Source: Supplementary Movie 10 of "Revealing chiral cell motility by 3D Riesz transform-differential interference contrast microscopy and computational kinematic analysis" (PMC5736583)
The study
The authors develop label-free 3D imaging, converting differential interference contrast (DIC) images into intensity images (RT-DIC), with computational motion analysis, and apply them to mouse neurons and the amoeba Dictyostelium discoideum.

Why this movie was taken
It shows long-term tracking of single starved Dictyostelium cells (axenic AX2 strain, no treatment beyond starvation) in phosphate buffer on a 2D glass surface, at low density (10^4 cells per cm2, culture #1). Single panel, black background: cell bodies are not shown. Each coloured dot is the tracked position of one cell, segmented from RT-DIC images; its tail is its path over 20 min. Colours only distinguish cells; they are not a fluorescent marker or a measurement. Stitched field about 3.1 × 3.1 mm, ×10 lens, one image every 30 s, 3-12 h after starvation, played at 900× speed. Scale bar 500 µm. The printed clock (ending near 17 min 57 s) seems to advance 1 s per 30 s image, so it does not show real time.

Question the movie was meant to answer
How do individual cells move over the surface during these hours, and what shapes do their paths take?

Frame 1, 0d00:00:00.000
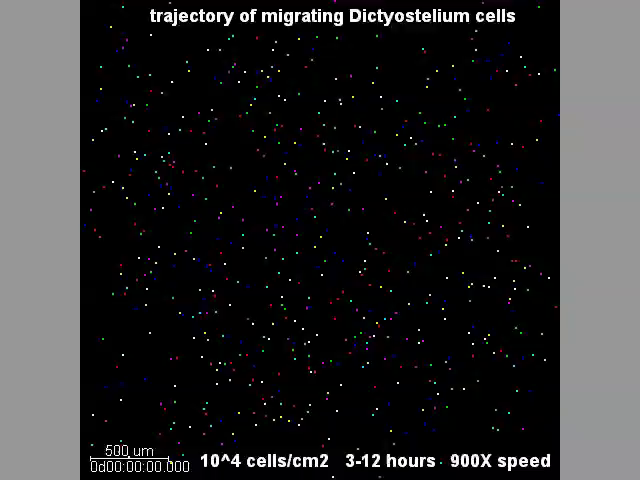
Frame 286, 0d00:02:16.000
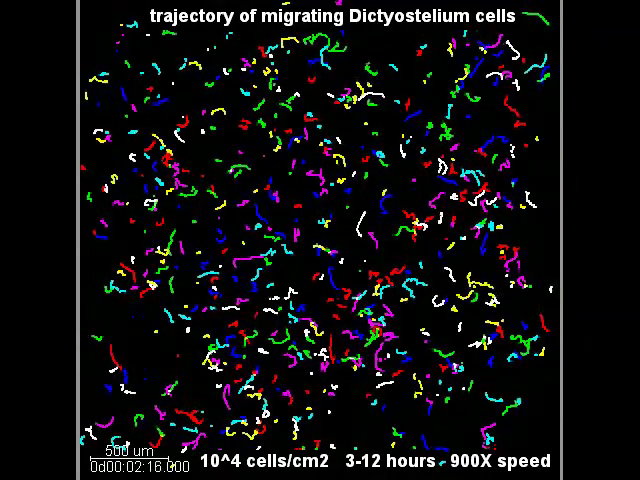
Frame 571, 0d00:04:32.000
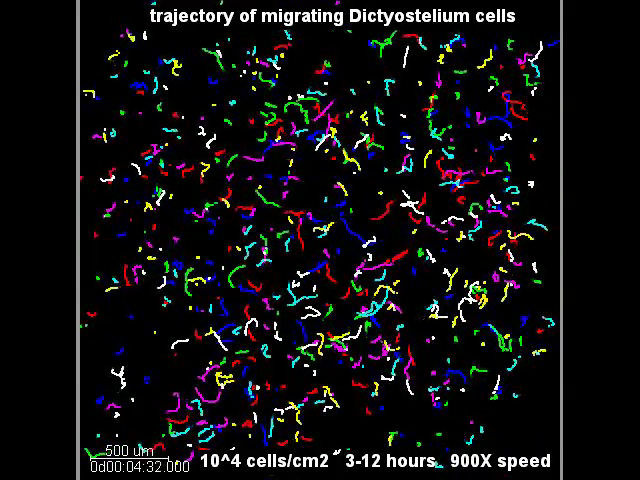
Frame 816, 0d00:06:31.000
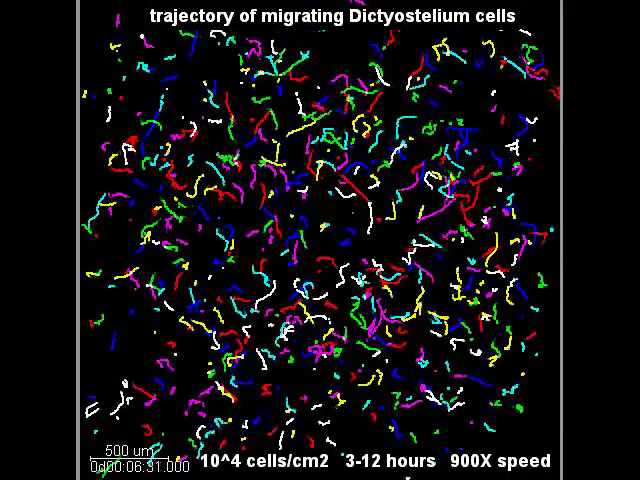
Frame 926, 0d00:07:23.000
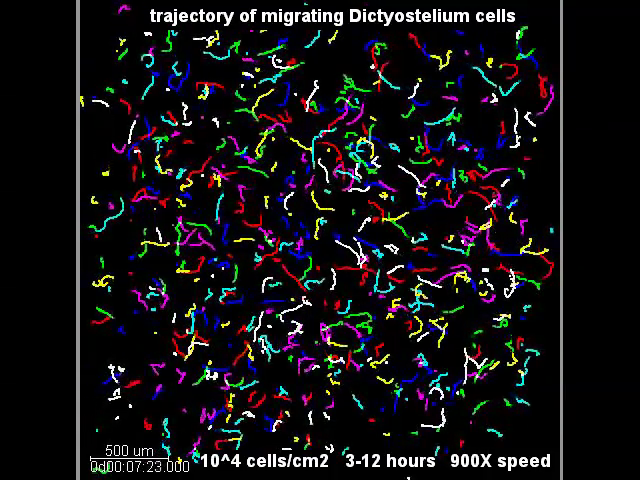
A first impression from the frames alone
Possible weak clockwise handedness in unguided crawling. The notes report an average clockwise turn as displayed of about 2° per 4 min (95% range 1-3°), in both halves of the field. The contact sheets show single-cell curls in both directions, so a bias this small cannot be confirmed by eye. If real, it means chirality in an uncued cell, and the background does not predict it. The summary cites wild-type cells as turning left and right equally and a chemotaxis-deficient strain as drifting clockwise, so a bias in starved AX2 would be unusual. A chiral actin cortex at the glass contact is a guess. Camera mirroring, slow stage rotation and biased label swaps are alternatives.

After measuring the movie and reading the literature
Crawling amoebae veer slightly clockwise, as already reported
Single starved slime mould amoebae crawling on glass veer very slightly clockwise on average; the small bias is measurable in this movie and is already a headline result of the paper it comes from.

Starved Dictyostelium crawling on glass with no imposed cue wander. The question was whether their paths carry a slight handedness. In this culture they do, and the source paper says so.

First, the test that did not decide. The first reader said the finding would fall if isolated cells showed no bias. Tails at least 6 pixels from any other turn 3.8° clockwise, but the interval (-0.3 to 8.5, 1458 tails) includes zero and 49% turn clockwise; a smaller set gave 0.8°. They do not differ from length-matched crowded tails either (+0.1°, -3.6 to 4.3). My data cannot say that the bias belongs to the lone cell.

What is seen is a population mean. Over 27 snapshots, 20-minute tails turned 4.7° clockwise (2.9-6.7, 4090 tails); 53% of tails turned clockwise and 22 of 27 snapshots were positive. Interleaved snapshots gave 6.1°. Mirrored images reverse the sign; rotated images keep it. Synthetic unbiased cells read zero, and cells turning 2° per 4 min read 4.2°, so the first reader's estimate is about right. The field rotates by less than 0.1° per 20 min.

The other movies are weak. Movie 9, part of the same culture, leans clockwise in 97 of 178 tracks, borderline. Movie 8, another culture, shows slightly more anticlockwise area, which does not measure mean rotation.

The paper settles novelty. Clockwise migration is in its abstract, and its results cite this movie as the illustration. Figure 6f plots the cumulative turn of this culture; Figure 6g compares eight cultures with and without contact. Supplementary Figure 7 gives the histograms for its 625 cells. Seven of eight cultures are significant for angular velocity, six of eight for curvature; culture 4 is neither. Contact-free cells keep the bias in the paper's analysis, the test my tails could not decide.

The nearest other paper reports the same clockwise sign in chemotaxis-deficient cells on agar and cites this one. The reader's idea that wild-type cells turn equally probably rests on turn counts from 12 AX4 cells, likely too few to see 53:47 (inference).

The cause is untested. The chiral-cortex idea is a guess; the authors' filopodial scheme (Figure 8) is by analogy with neurons, with the motor unknown. The claim covers starved AX2 on glass only: one culture measured by me, eight by the authors. It is real, small and already published.

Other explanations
Label swaps or cell encounters: not excluded by my isolation test alone; the isolated-minus-others difference is +0.1° (-3.6 to 4.3), so neither an effect nor its absence is proved. Against it: the paper finds equal means with and without contact. About 7%.
Analysis artefact: mirror, rotation and synthetic controls speak against it. About 3%. Mirroring would not expose a chiral fault in the authors' own tracking, which I cannot test.
Stage or field rotation: 0.08° per 20 min; under 1%.
Mirrored display: untestable from pixels; would reverse the sign, not remove the bias. The microscope is upright and KI cells in another lab have the same sign. About 5%.
Spiral waves or collective rotation: authors saw none; I did not test it. About 2%.

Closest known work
Nearest: PMC5736583 (source; passages, figures and supplements opened): same culture, same sign, same claim; its rate, 0.014 °/s or about 3.4° per 4 min, is larger than my roughly 2°. Nothing is left as new.
PMC13710842 (passages opened): starved chemotaxis-deficient KI cells and small clusters on agar, mean -1.6 to -3.2° per min in three experiments, described as clockwise with the same sign as wild type; cites the source. Differs in strain, substrate and collective spirals.
PMC2358978 (passages opened): 12 isolated AX4 cells, equal frequency of left and right turns. Counts turns, in another strain; probably could not resolve 53:47 (inference).
PMC2668753 (passages opened): alternating right/left pseudopods; not a test of mean handedness.

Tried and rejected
All tails without a head-confidence cut: 49.7% clockwise, mean still positive. Unoriented tails: +5.3±2.3°, where zero was expected; these have partial head evidence, so this is not a clean null, and the mirror and synthetic controls replace it. Isolation at 6-10 px: inconclusive twice. Movie 9, first tracking: contaminated by caption pixels and short of tracks; redone. Movie 8 colour area: leans anticlockwise, not a valid test of the mean. Immobile reference spots: nearly all caption pixels, so the displacement field was used for rotation. Colours: 7 of 7 positive means, 2 of 7 individually clear of zero. Late decline: trend includes zero.

